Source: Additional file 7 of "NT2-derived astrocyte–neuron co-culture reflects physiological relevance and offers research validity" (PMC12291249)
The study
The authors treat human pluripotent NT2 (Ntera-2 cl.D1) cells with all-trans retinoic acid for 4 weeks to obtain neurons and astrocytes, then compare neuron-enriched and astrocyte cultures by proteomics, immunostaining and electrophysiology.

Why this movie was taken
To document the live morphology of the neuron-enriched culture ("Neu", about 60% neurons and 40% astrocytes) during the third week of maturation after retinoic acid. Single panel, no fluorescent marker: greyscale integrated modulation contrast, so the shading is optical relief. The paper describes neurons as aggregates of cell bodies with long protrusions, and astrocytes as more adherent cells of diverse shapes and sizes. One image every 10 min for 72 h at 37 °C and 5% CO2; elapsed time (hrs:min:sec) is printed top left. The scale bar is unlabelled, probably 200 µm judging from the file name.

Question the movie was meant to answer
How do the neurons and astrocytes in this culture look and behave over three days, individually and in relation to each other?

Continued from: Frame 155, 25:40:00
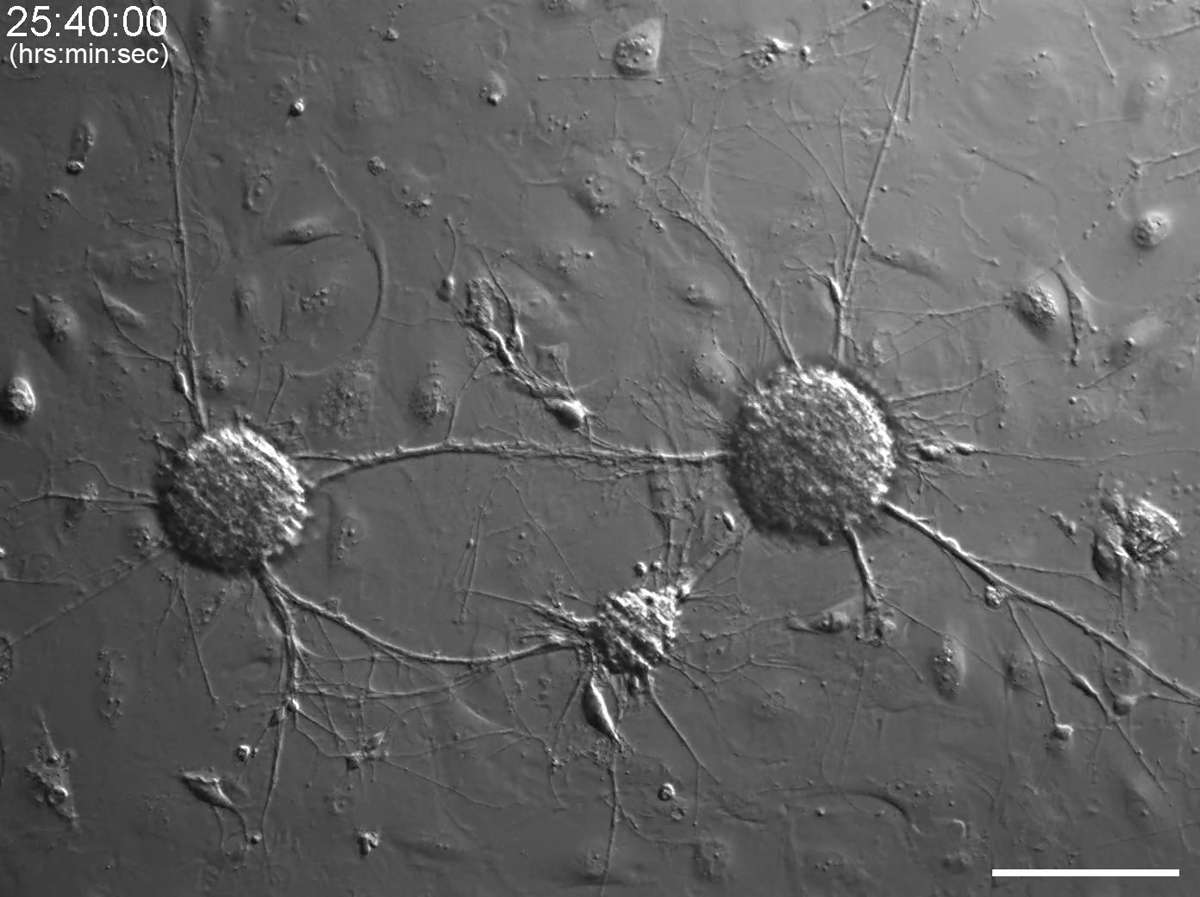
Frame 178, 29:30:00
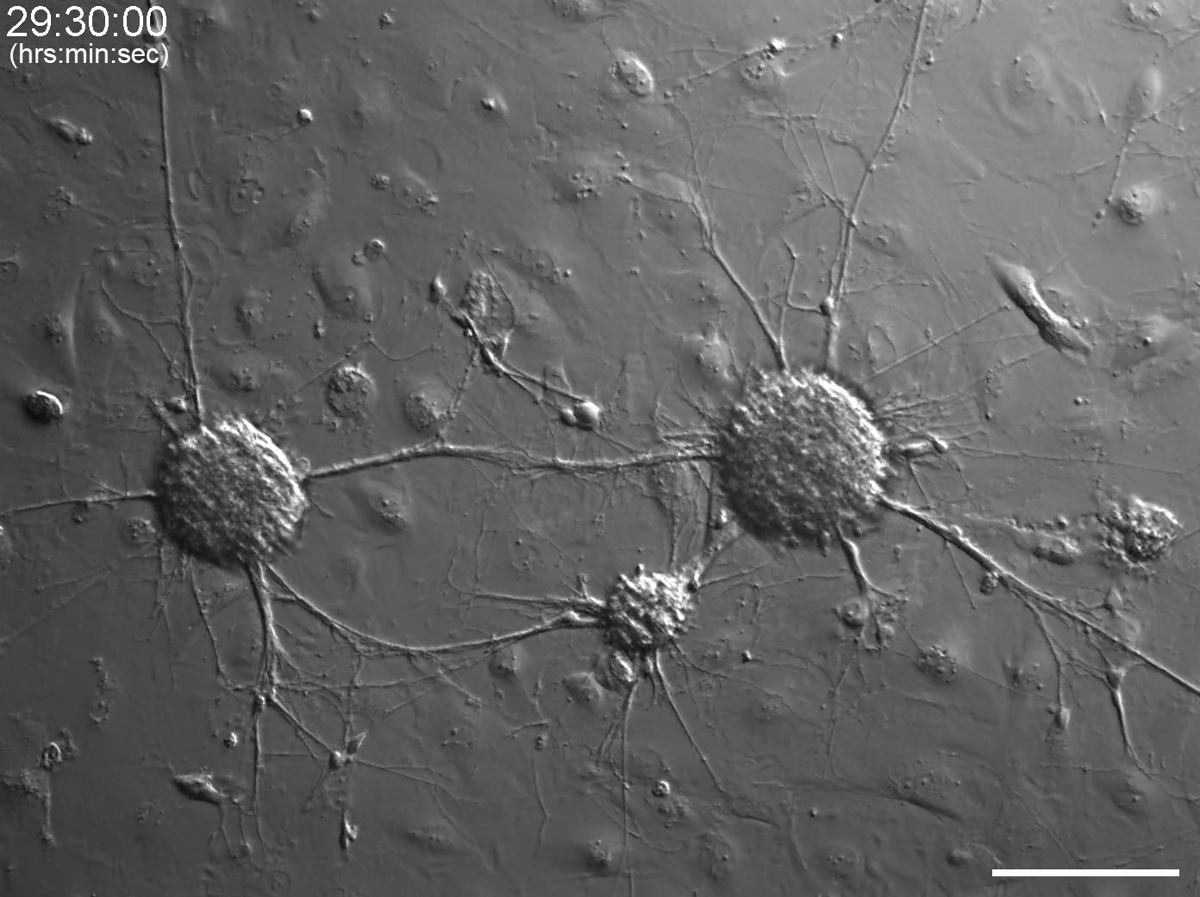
The flat cells now show the contraction–spreading cycle most clearly, and it need not involve division. Beside the left aggregate, a broadly spread granular cell, probably an astrocyte, pulls in its curved margin by 26:20, leaving a long tail. It is a compact granular body with thin retraction fibres by 27:40, then a low granular disc again by 29:30. Actomyosin contraction with partial loss of adhesion fits, as the fibres keep hold of old adhesion sites. Beyond the largest aggregate's side link, the presumed astrocyte that has cycled since the start narrows from a broad disc into a thick rod.

The spindle at the smallest aggregate holds until 26:20, loses its tip by 27:00, then rounds up and flattens against the aggregate, as expected once a contracted cell loses its foothold.

This aggregate also becomes rounder, and its centre comes almost 30 µm closer to that of the largest one while moving away from the left aggregate, probably drawn by their shared neurites. The main cable is kinked by roughly 20–25° at 27:30–28:30 where the branch joins, strengthening the case for side tension.

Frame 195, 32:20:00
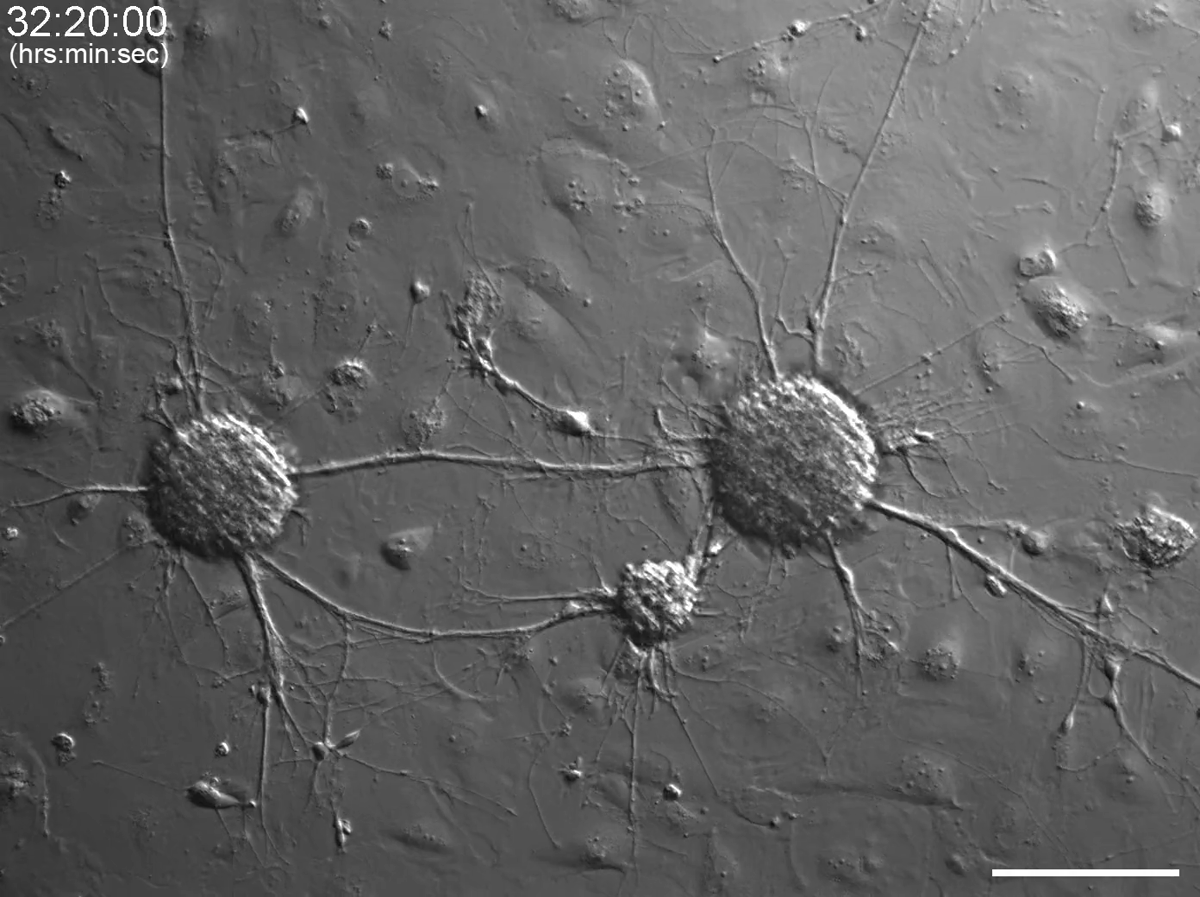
The neuronal network releases side anchors while its main axis stays intact. The branch that held the main cable in a peak no longer reaches it by about 31:00, and the kink softens into a shallow arch, its height falling from roughly 20 to 12 µm. That supports side tension as part of the cause, although some of the bend remains. The freed cord now ends on a cell whose fine process runs toward the largest aggregate. Above that aggregate, one cable loses its outer side strand and curves toward its remaining branches, another exchange of anchors.

The smallest aggregate becomes more compact and moves perhaps another 15–20 µm toward the largest, so pull through their shared neurites still looks likely. The cell flattened below it is no longer distinct, exposing a fan of neurites.

The rod-shaped presumed astrocyte keeps its form until about 31:20, compacts within half an hour, then spreads into a granular oval, suggesting rapid contraction after losing an end attachment. A thin granular patch that already lay against the rod rounds into a small two-lobed body beside it. Being there before the contraction, it is probably a neighbour or a remnant rather than a division product. Beyond the left aggregate, a rounded cell re-spreads.

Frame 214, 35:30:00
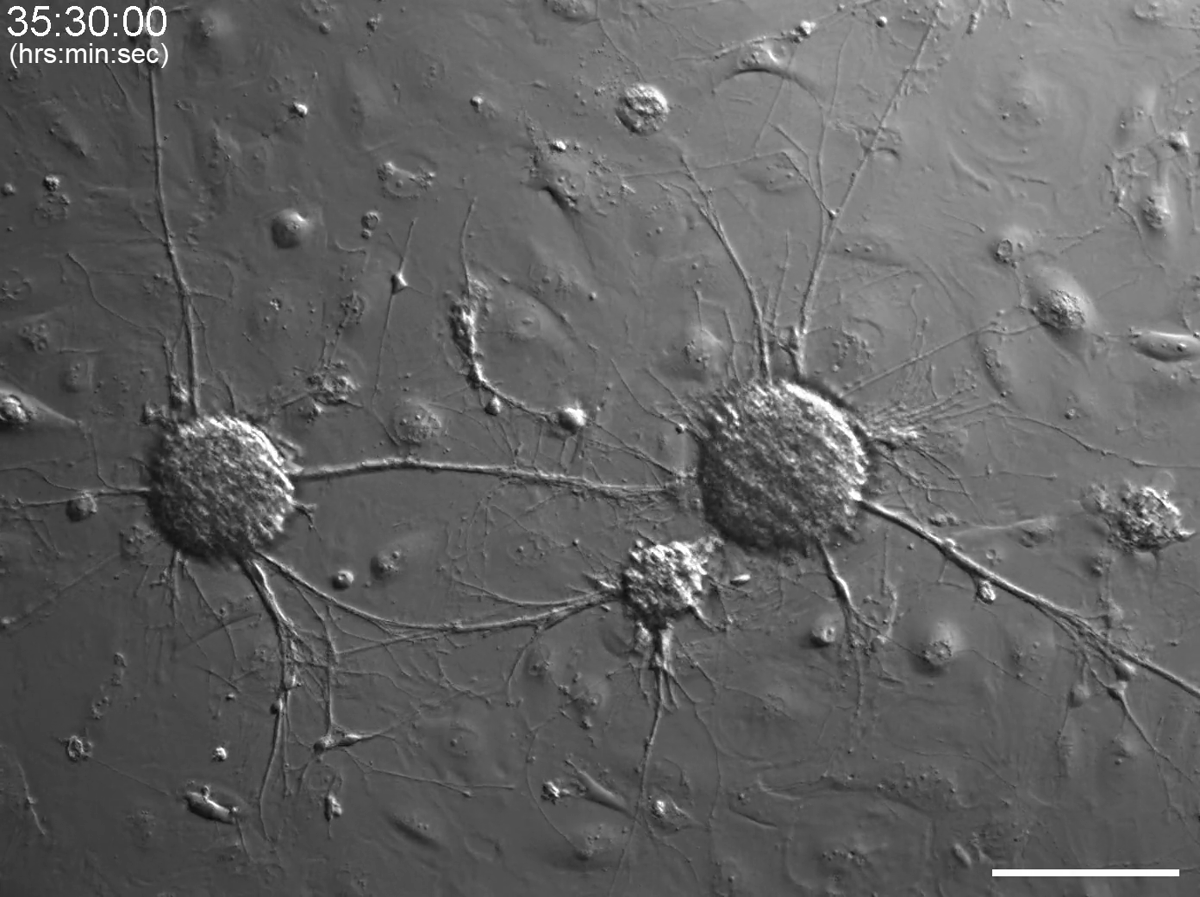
The smallest neuronal aggregate and the largest are closing on each other, probably because the neurites bridging them contract. The bridge shortens steadily until only a narrow gap remains: the smallest aggregate moves perhaps another 20 µm, and now the largest also yields by roughly 10 µm, so it is not a fixed anchor. The neurites below the smallest aggregate gather into one trunk, consistent with zippering as they are drawn out behind it. They have not merged.

The main cable loosens into thin strands where it meets the largest aggregate, mostly after 34:30, so even this link is open to rearrangement. Near the freed cord, a small cell shifts almost 30 µm and becomes bipolar, with long thin processes at both ends, probably a neuron.

Between the large aggregates' upper cables, a broad presumed astrocyte contracts by 34:00 and ends as a granular disc without visible division, while its neighbour stretches into a cell with concave edges.

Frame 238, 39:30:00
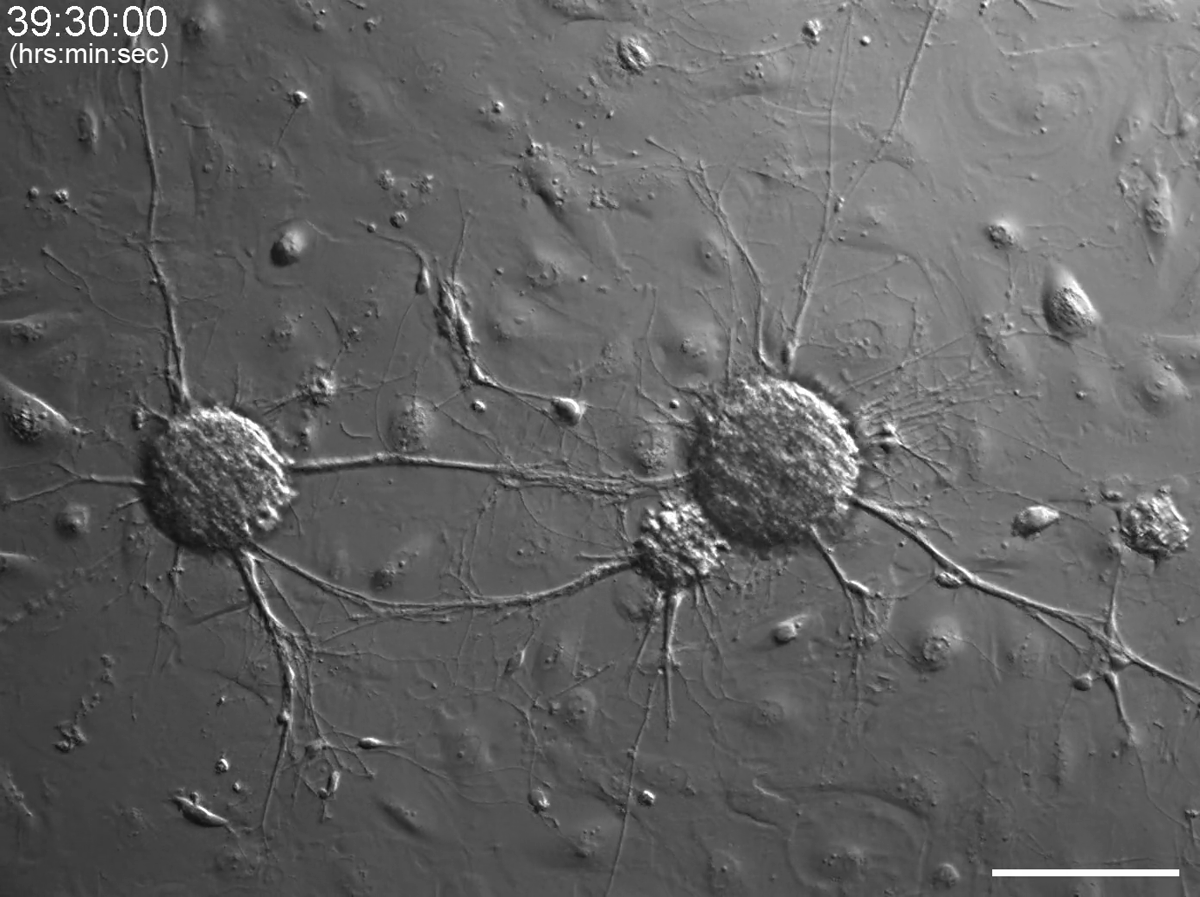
The smallest neuronal aggregate completes its approach and meets the largest. It travels roughly 40 µm, closing most of the gap by 37:30 and then pressing against the rim, while the largest barely moves. Contraction of their short neurite bridge remains the likely drive, perhaps now aided by cell–cell adhesion. A clear boundary still separates them, so this is contact without fusion. Its cable to the left aggregate stays attached and smoothly curved, so it must have lengthened or given up slack.

Along the thick cable that leaves the largest aggregate away from the left one, a small cell body slides about 40 µm inward at a steady 10 µm/h, suggesting migration along neurites, though the cable also bends there. Farther out, a neurite now joins this cable to the outer clump. The bipolar presumed neuron reaches the freed cord by 37:30 and stays with it.

A flat presumed astrocyte between that cable and the side link contracts into a bright compact body after 38:50. The granular disc above crawls away undivided, showing that a contracted cell can still migrate.

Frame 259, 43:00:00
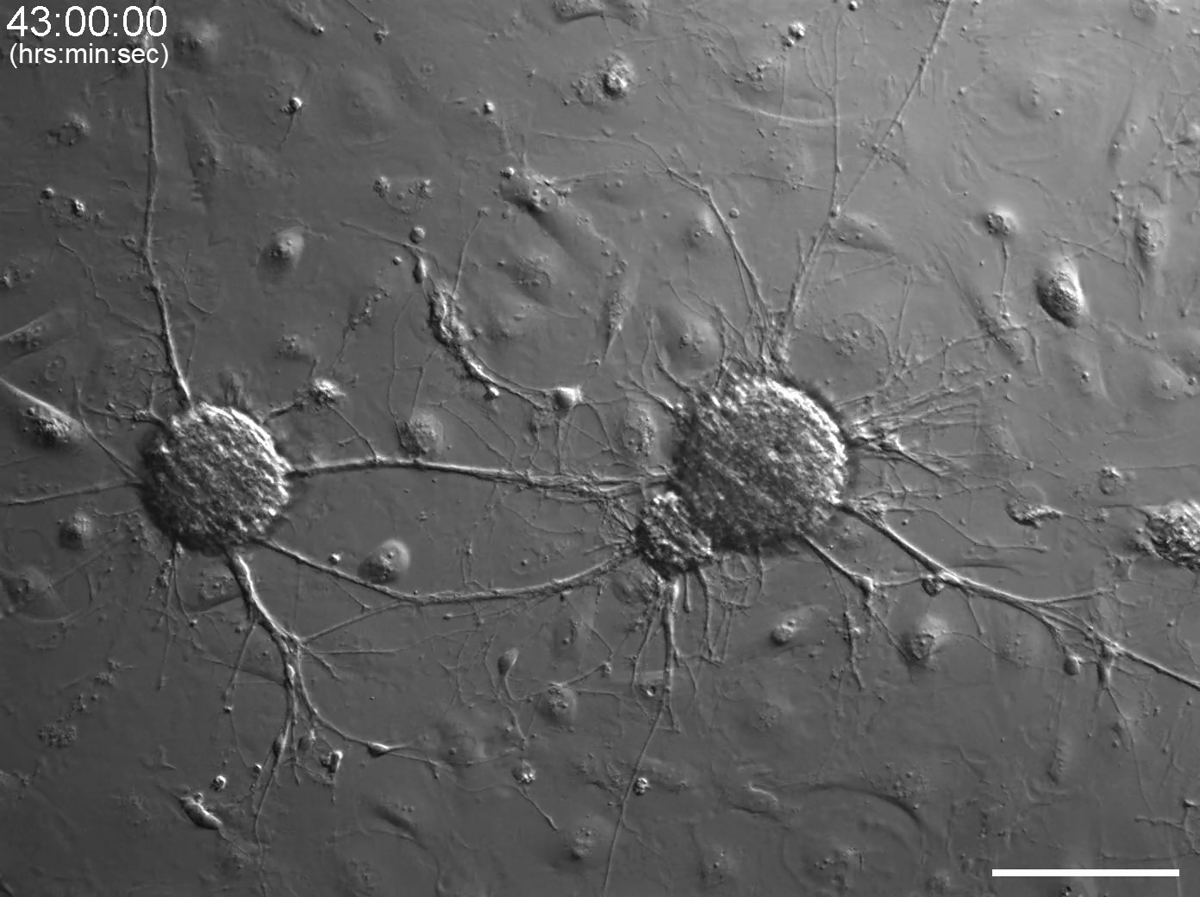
The smallest neuronal aggregate is settling into the largest, and the pair is starting to behave as one unit. The small one becomes partly tucked under or against its partner and their boundary blurs. Spreading cell–cell adhesion probably drives this, though full merging is not shown. The largest aggregate also shifts roughly 10 µm toward the left aggregate, and the cell body on its thick outer cable moves inward by somewhat more, so it may now be partly carried rather than migrating.

The outer clump's recent link to that cable fails: its neurite is lost by about 42:20, and the clump moves outward about 30 µm, fastest late on. That suggests opposing pulls on a weak contact. Below the left aggregate, loose strands zipper into a clean fork, while one cable above the largest aggregate frays at its base.

The contracted presumed astrocyte near that cable grows a tail, forked by 40:50, then between 41:50 and 42:20 loses its rounded shape and flattens to a granular ridge with a thin curved margin, without visible division. Re-spreading is likely, though damage cannot be excluded. Another rounds up between the two aggregate-linking cables.

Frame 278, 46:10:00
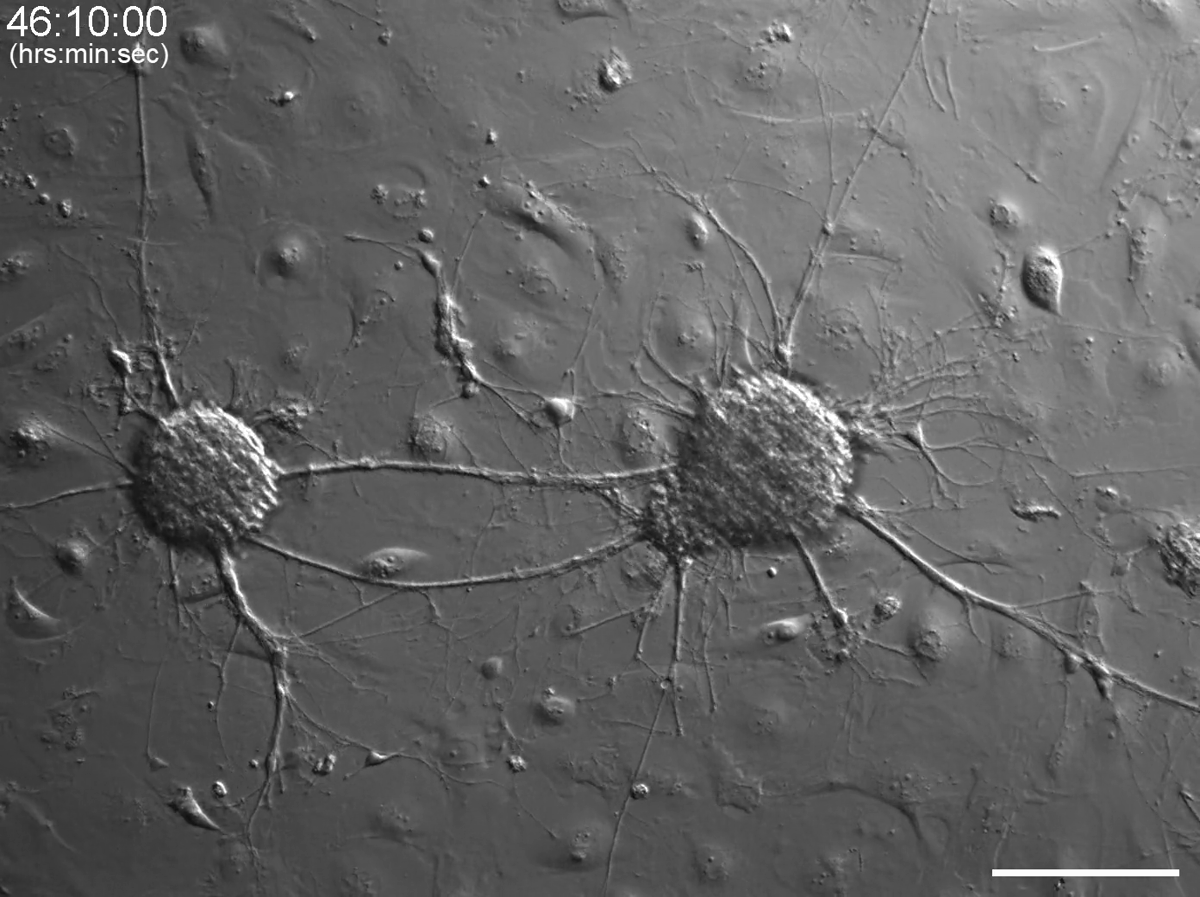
The two joined neuronal aggregates are coalescing: the boundary blurs further, leaving the small one as a low shoulder on the largest. Continued cell–cell adhesion, which tends to minimise exposed surface, would explain this, though mixing of their cells cannot be seen. The main cable, frayed at the largest aggregate since about 34:30, zippers back into one nearly straight bundle as the left aggregate shifts roughly 10 µm away, probably taking up slack.

The left aggregate is also gathering side material. The small cell group tethered beside it loses its fine links toward the main cable after 44:00, then ends about 30 µm closer and flatter, consistent with inward pull once opposing anchors let go. Beside its upper cable, the side bundle that ran out from the rim at 43:40 is kinked back ten minutes later and is a beaded tangle by 44:00, which then condenses around a bright body. Recoil of detached neurites is therefore likely, although a floating fragment could have snagged them.

The presumed astrocyte between the two aggregate-linking cables stretches from an oval into a spindle along the lower one, undivided, perhaps guided by it.

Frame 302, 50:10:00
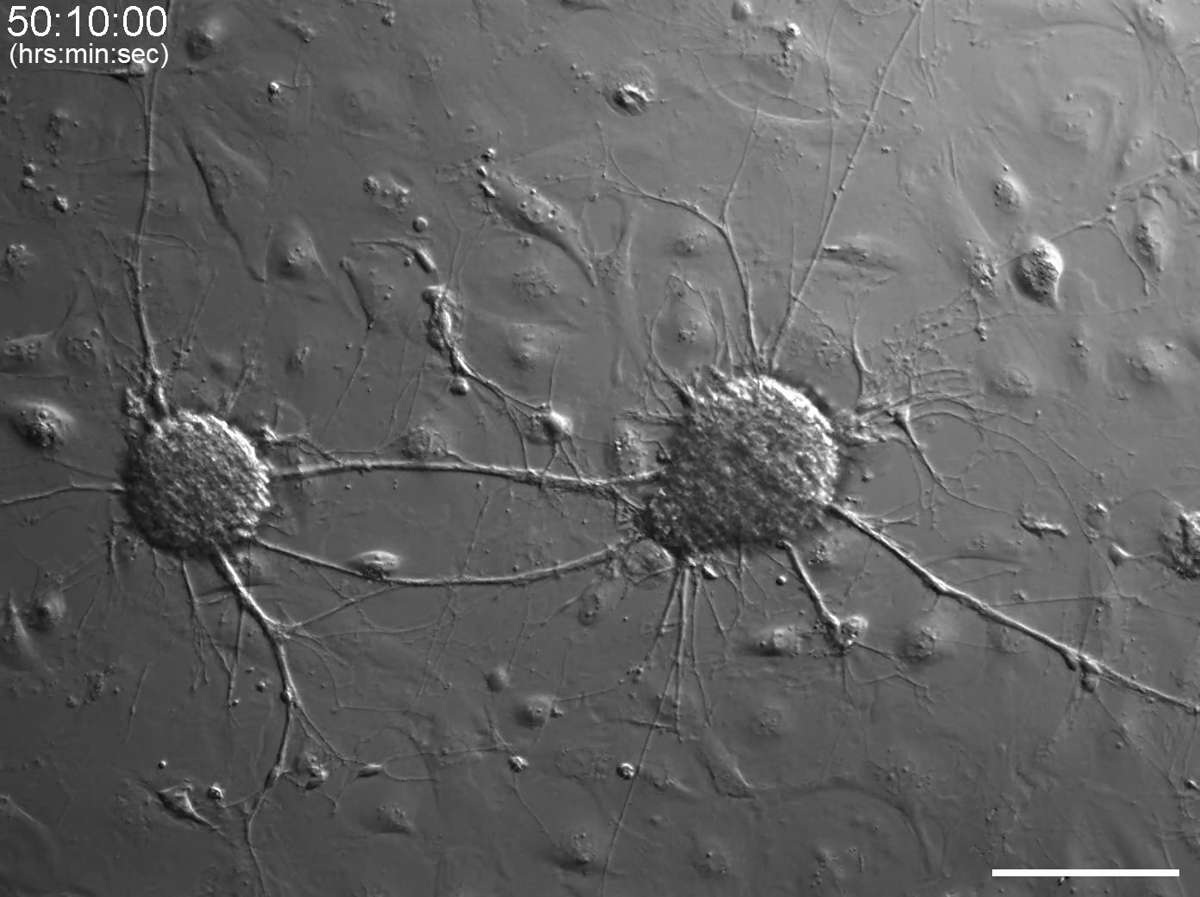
The joined neuronal aggregates are rounding into one body and shifting as a unit toward the left aggregate. The shoulder left by the smallest one softens further, and the pair moves roughly 10 µm. The left aggregate moves about 6 µm in the same direction, so the two come only about 4 µm closer. Pull through the two connecting cables is therefore plausible, with the left aggregate itself being drawn outward: on the far side, the side link straightens and the fan's forked branch is drawn out, as expected if they resist.

The move also changes how neurites attach. The two cables above the pair, which shared one base, separate at the rim, and the left one loses its curve. Strands below it spread into a fan, so unzippering there is probably driven by the shifting load.

Side material keeps being collected. The bright body and tangle beside the left aggregate's upper cable collapse toward its rim. Below the largest aggregate, a compact granular cell elongates by 46:50 and travels about 40 µm to the clump at the short cable's tip, where a rounded body then sits. Crawling or neurite pull could do this, and its type is uncertain.

